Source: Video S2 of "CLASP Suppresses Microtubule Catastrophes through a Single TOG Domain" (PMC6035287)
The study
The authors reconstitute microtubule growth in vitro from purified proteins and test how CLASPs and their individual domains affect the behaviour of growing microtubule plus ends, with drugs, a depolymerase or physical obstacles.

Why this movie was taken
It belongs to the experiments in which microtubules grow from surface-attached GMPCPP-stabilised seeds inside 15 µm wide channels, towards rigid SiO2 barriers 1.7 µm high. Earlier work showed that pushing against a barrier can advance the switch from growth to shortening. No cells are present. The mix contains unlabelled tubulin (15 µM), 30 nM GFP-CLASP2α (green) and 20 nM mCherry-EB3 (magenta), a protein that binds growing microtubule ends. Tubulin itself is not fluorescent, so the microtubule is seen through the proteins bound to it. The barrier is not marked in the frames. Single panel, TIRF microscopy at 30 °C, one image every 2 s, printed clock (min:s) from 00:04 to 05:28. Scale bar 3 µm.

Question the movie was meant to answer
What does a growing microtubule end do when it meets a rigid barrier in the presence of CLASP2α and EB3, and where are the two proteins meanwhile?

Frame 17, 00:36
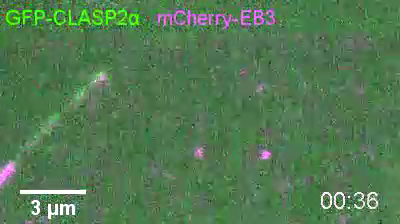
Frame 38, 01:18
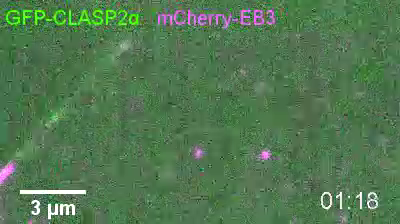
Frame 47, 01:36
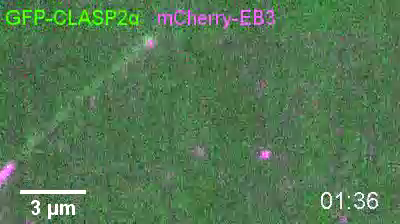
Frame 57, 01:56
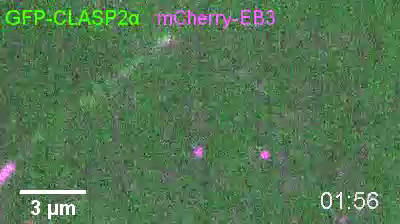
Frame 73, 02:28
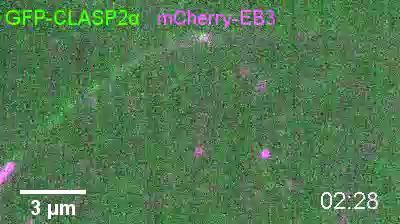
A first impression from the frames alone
The end stalls and loses most of its EB3 at probable first contact, then recovers and slips sideways without shortening. Seen: around 01:04-01:18 elongation falls to about 0.3 µm in 14 s and tip EB3 drops below half. By about 01:08 the tip already lies close to the line it later follows, so contact probably precedes the visible deflection at about 01:24. EB3 is compact again by 01:26, and growth resumes along the line. Known: loss of EB signal under slowed growth often precedes catastrophe. Inference: this looks like a brief load-bearing phase in which the cap thinned, ended by slipping. It is the one moment when CLASP2α's protection would matter most, because later contact is nearly tangential. CLASP2α remains detectable at the end through the dim phase. A spontaneous pause, or the tip lifting from the illuminated layer, would look similar.

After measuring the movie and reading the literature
Microtubule tip dims and slows near a wall
In the one microtubule filmed here, the growing end lost more than half of its EB3 label and grew at roughly half speed for about 20 seconds as it reached a rigid wall, then regained its EB3 and carried on along the wall without shortening.

In 1 of 1 microtubules followed here, the growing end lost over half of its EB3 around first contact with a rigid wall, slowed but kept growing, and regained its EB3 without shortening. That is what is seen. Why it dims is untested: the files offer no labelled tubulin, marked wall, height readout or matched CLASP-free contact. The one timing test available went against simple contact: EB3 began to fall 4-6 s before the end reached the line it later followed.

The EB3 loss is real. Its peak falls from about 100 to 33-56 over frames 30-39 and returns to 79-104 by frames 41-45, while seed and fixed spots stay steady. CLASP2α dims less, so the EB3:CLASP ratio drops from 1.67-2.08 to about 1.27. CLASP2α does not recover when EB3 does. Lifting out of the illuminated layer predicts equal changes, so it is unlikely to be the whole story.

The stall is not real. A centroid tracker gives the reader's 0.3 µm in 14 s, but fluorescence lay beyond that point. EB3 edges independent of it advance at 1.8-2.0 µm/min, against about 3.2 before. An unstable fit gave 0.9-2.0, so the slowdown is firm but its size is not.

First contact is not special: 2 of 3 dim episodes come later along the wall. Growth rate and EB3 correlate over the movie (0.54) but not before contact (-0.21).

Elsewhere, EB3 also dims near a wall in 2 of 2 testable microtubules. In Video S3 Buckling 1 both proteins dim together and EB3 returns only partly and briefly. In Video S1, without CLASP, EB3 fades with tubulin still visible and the end later leaves the wall. Full recovery is therefore 1 of 3, and protection by CLASP2α is not tested.

The leading reading is slowed growth at the wall with a thinned, spread EB3 zone (45%). The strongest rival is the paper's 'tip repair' (30%): EB3 halves, the lead slows, brightness returns. About one such event would be expected in a movie this long, but no fast rear comet is resolved.

The nearest paper opened is the source, which reports slowing, pausing and slipping in buckling; its montage of this event skips the dim phase. EB brightness following growth speed is already known. What remains new is a frame-by-frame record of one contact: a small new case of known behaviour.

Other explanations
1. Loss of some protofilaments and 'tip repair' (paper's Fig. 7), at the wall by chance or helped by it. About 30%. FOR: starts before contact; EB3 to about 0.4 then full, against 0.48 and 1.15 in Fig. 7D; lead slows but continues; EB3 is a plateau about 0.9 µm long; about 0.2 events per min with CLASP2α, so about one expected in 5.4 min. AGAINST: no fast rear comet resolved, a faint shoulder at 7.05 µm stays put; about 20 s against mean 54 s, 0.9 against 1.6 µm.

2. Tip lifted out of the illuminated layer. About 18% as main cause, likely a contributor. FOR: both proteins dim; in Buckling 1 almost together (-73% and -63%); onset precedes contact. AGAINST: ratio drops by about a quarter to a third; in the 0.7 µm just behind, CLASP falls only 9-13% (EB3 16-25%); EB3 returns while CLASP does not.

3. Compression or display artefact. About 5%. AGAINST: fixed spots and seed steady, about 10 frames long. FOR: single frames are smeared (frame 34) and the file is heavily compressed.

Remainder: unlisted causes.

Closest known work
NEAREST, opened: PMC6035287 (source). Same: growth slows at contact, then continues and slips without catastrophe with CLASP2α; EB3 halves and recovers in tip repair. Left as new: a frame-by-frame EB3 and CLASP2α record of one sliding contact.
PMC6398475 (opened, passages): EB comet intensity is linear with instantaneous growth speed in vitro; this already predicts dimming when growth slows. No barrier or CLASP.
PMC5079405 (review; opened, passages): growth continues more slowly under pushing force.
PMC7041679 (opened, passages): CLASP2 and curved protofilaments in mitosis; no barrier.
PMC4829414 and PMC7280784: search listings only, not opened.
From memory only, not found in targeted searches: a Dogterom-group study of EB3 cap dynamics in growth stalled at microfabricated barriers. If as recalled, it would take most of what is left as new.

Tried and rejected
Comet-centroid tracking: false near-stall; rejected after signal was found beyond the tracked tip. Its late-movie rates (0.65 µm/min near frames 133-142) share this bias and were not rechecked with the edge measure. Edge-model fit: unstable. CLASP threshold edge: contaminated by the printed label beyond r = 8.6 µm; the summed-channel edge used for the intensity bands is affected at frames 42 and 46, so a check values after frame 40 are less safe. Full catch-up test: pre and post lines differ by 0.57 µm, which favours real lost growth, but unequal rates and centroid bias make it inconclusive. Video S3 box maximum jumped to another spot; redone locally. Video S1 EB3 is saturated at its peaks.

